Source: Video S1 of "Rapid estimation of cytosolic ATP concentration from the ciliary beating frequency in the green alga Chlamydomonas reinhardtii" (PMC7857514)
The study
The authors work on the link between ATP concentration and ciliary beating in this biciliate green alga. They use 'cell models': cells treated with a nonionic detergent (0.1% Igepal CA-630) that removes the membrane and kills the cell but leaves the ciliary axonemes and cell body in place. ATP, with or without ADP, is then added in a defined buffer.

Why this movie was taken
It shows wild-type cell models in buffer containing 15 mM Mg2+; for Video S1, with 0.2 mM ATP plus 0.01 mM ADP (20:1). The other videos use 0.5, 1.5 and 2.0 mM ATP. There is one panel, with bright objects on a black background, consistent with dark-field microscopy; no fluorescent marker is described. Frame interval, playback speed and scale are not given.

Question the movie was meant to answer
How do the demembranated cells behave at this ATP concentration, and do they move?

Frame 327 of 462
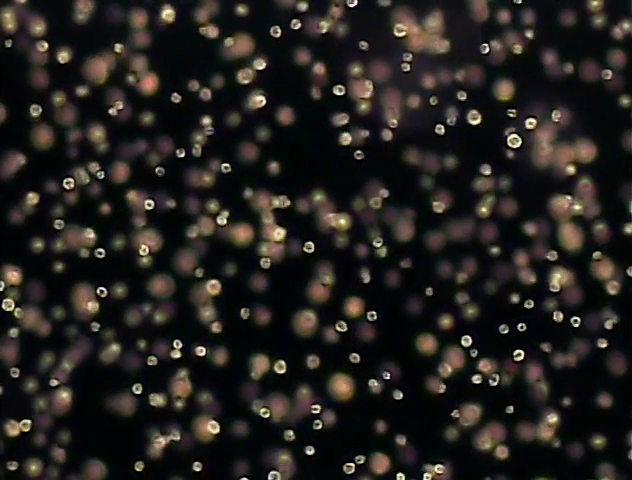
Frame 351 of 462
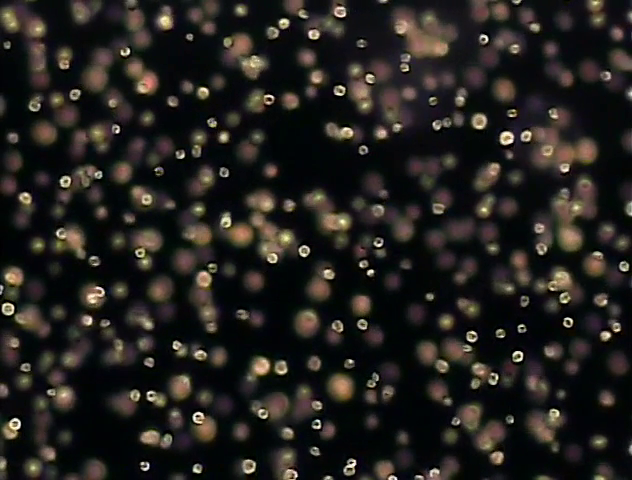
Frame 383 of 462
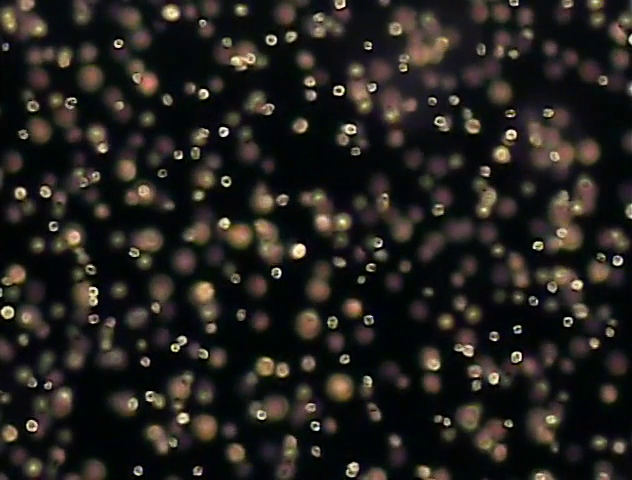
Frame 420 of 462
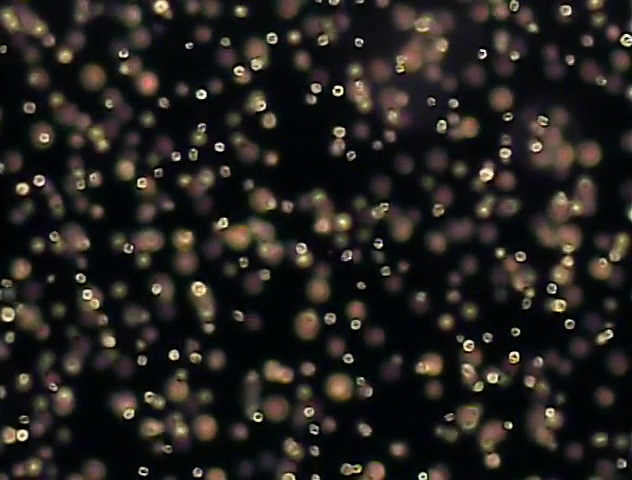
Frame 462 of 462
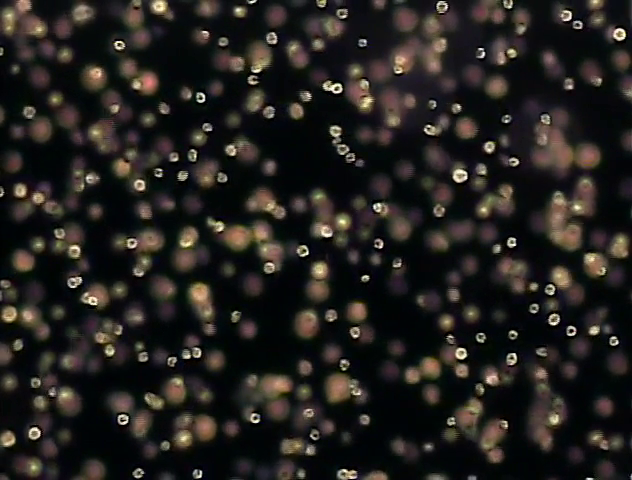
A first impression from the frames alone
A larger cell model appears to meet a passive one, reverse its drift and leave the focal plane with it. Seen: one sharp ring drifts slowly and evenly for about 300 frames, in parallel with a similar ring beside it. A larger body that had been out of focus sharpens next to it around frames 343-369. The passive ring then stops its sideways drift and shifts slightly the other way, away from the larger body. From about frame 409 both blur, and by 462 they form one elongated image. Inference: the larger body may push or carry the passive one, which would make a reactivated model move a load without any signalling. The third ring also loses focus at about the same time, so a local vertical flow or sinking is a real alternative.

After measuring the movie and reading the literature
Dead alga slightly nudged, not shown to be carried
A slowly drifting dead alga stops and turns before a larger one reaches it, gets at most a three-pixel nudge when their outlines meet, and then blurs in a region where about half of its sharp neighbours blur too, so carrying is not shown.

What cannot be tested comes first: the movie has no depth information, so neither true contact nor carrying can be shown. There is one event.

In this movie, dead algae whose cilia have been restarted with ATP drift and swim slowly. The first reader thought a larger one met a passive neighbour, turned it round and took it out of focus. The sequence is largely visible. I fitted each body as a soft-edged disc.

The order of events does not fit pushing. The smaller ring halts sideways near frame 305 and creeps back from about 340, but the rims meet only at 392-394. While it halts, the larger body is out of focus and moving the other way in x. It is, however, sweeping down past the ring at that time, so an effect of its flow remains possible. Changes this large occur in 26% of 383 slow-track windows, mostly in crowded places.

Contact does coincide with a change. At 390-404 the ring speeds up from 0.018 to 0.188 px/frame along the larger body's motion, and its far edge advances 2.9 px. The change along the push direction exceeds any in the ring's own 65 earlier windows, yet is near the 90th percentile for isolated slow tracks. I read it as a probable small shove.

Carrying out of focus is unproven. The ring began to blur at about 180-240, long before contact. Of 20 sharp neighbours, 11 also lose over 15% of their sharpness, against 19 of 70 distant ones, and the local region loses 22% with the pair masked out. Thirteen of 16 fixed bodies change little, so the microscope was not simply refocused. Sinking or vertical flow is inferred, not seen. Against this, the ring loses more than any of the 90 others, although its overlap with the larger body inflates that figure. I therefore leave 18% for carrying.

My first population test of contacts failed a positive control and is withdrawn. A version that passed a simulated control finds no typical push: in 240 approaches, 29 exceed +0.1 and 46 fall below -0.1 px/frame. It covers smaller rings than this pair. I found no carrying in three other movies and one brief nudge.

The source paper, in passages and Figures 1, 2, S1, S3 and S4, does not describe this. The nearest paper opened shows live Chlamydomonas entraining small beads (PMC4992151). Only a possible nudge between two dead, cell-sized bodies is left as new, and that is minor.

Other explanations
A. The large body carries B out of focus: about 18%, raised because B's focus loss is the most extreme of 1+20+70 tracks. For: step at contact, A and B share vy (0.363, 0.360 px/frame at 414-430), but that lies in the overlapped-fit period. Against: the stop, reversal and start of defocus all precede contact; 11 of 20 neighbours also blur.
B. Near-field flow from A caused the stop at about 305: about 25%. For: A sweeps past at 0.38 px/frame in y with an apparent gap of 2.6 px at 308, just when B stops. Against: A is at another depth, and its x motion is opposite to B's change.
C. The stop is ordinary drift change or nearing a surface: about 50%. For: changes of at least 0.095 px/frame occur in 26% and x reversals in 13% of 383 windows (113 tracks), mostly crowded; sharp neighbours' vx weakens -0.08, -0.07, -0.04. Against: it returns to -0.06 at 390-420.
D. Overlap in projection only, no contact: about 35%.
E. Global refocusing: about 5%; whole-field sharpness 3.62 to 3.49.

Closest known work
PMC4992151 (opened by passages), Jeanneret et al. 2016: live Chlamydomonas move passive 1 um beads by far-field loops and by rare near-contact entrainment (mean jump 12.6 um). Same: a swimmer displaces a passive body at a close encounter. Differs: live cells and small beads. What is left as new here is only a possible nudge of about 3 px between two demembranated, cell-sized bodies.
PMC10004597 (abstract only): theory of beads propelled by isolated demembranated Chlamydomonas flagella, noting earlier experiments. Dead axonemes moving a load is therefore known; the bead is attached.
PMC13014229 (abstract only): collective, light-driven transport of large particles.

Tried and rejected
- First contact test (threshold 14.5 px; medians -0.017 to -0.055, n=92, 80, 92, 24) is withdrawn. On simulated pushes it detected only 3%.
- Rerun at 12 px, which detected 100% of simulated pushes and 0% of simulated pass-throughs (40 each): 240 approach events in four movies, medians -0.024, -0.020, -0.030, -0.032; >0.1 in 29, < -0.1 in 46. No typical push. The slight negative bias (p=0.02 in the main movie) may be tracker pulling near contact (untested). It covers small rings; A and B touch at about 15 px, so this event is outside it. The simulation is simpler than the movies.
- Top 'push' in mmc2.mp4 is a tracking error: the doublet does not move.
- Earlier wording that the ring sinks 'along with its neighbours' is narrowed to about half of them.
- Only 8 isolated windows (4 tracks) passed the long-window test.
- Sharper objects move faster in the main movie (0.17 against 0.07 px/frame), but blur does not identify a surface.
- Artefacts: near-duplicate pair 460-461 and a jump at 462, outside the fitted event.

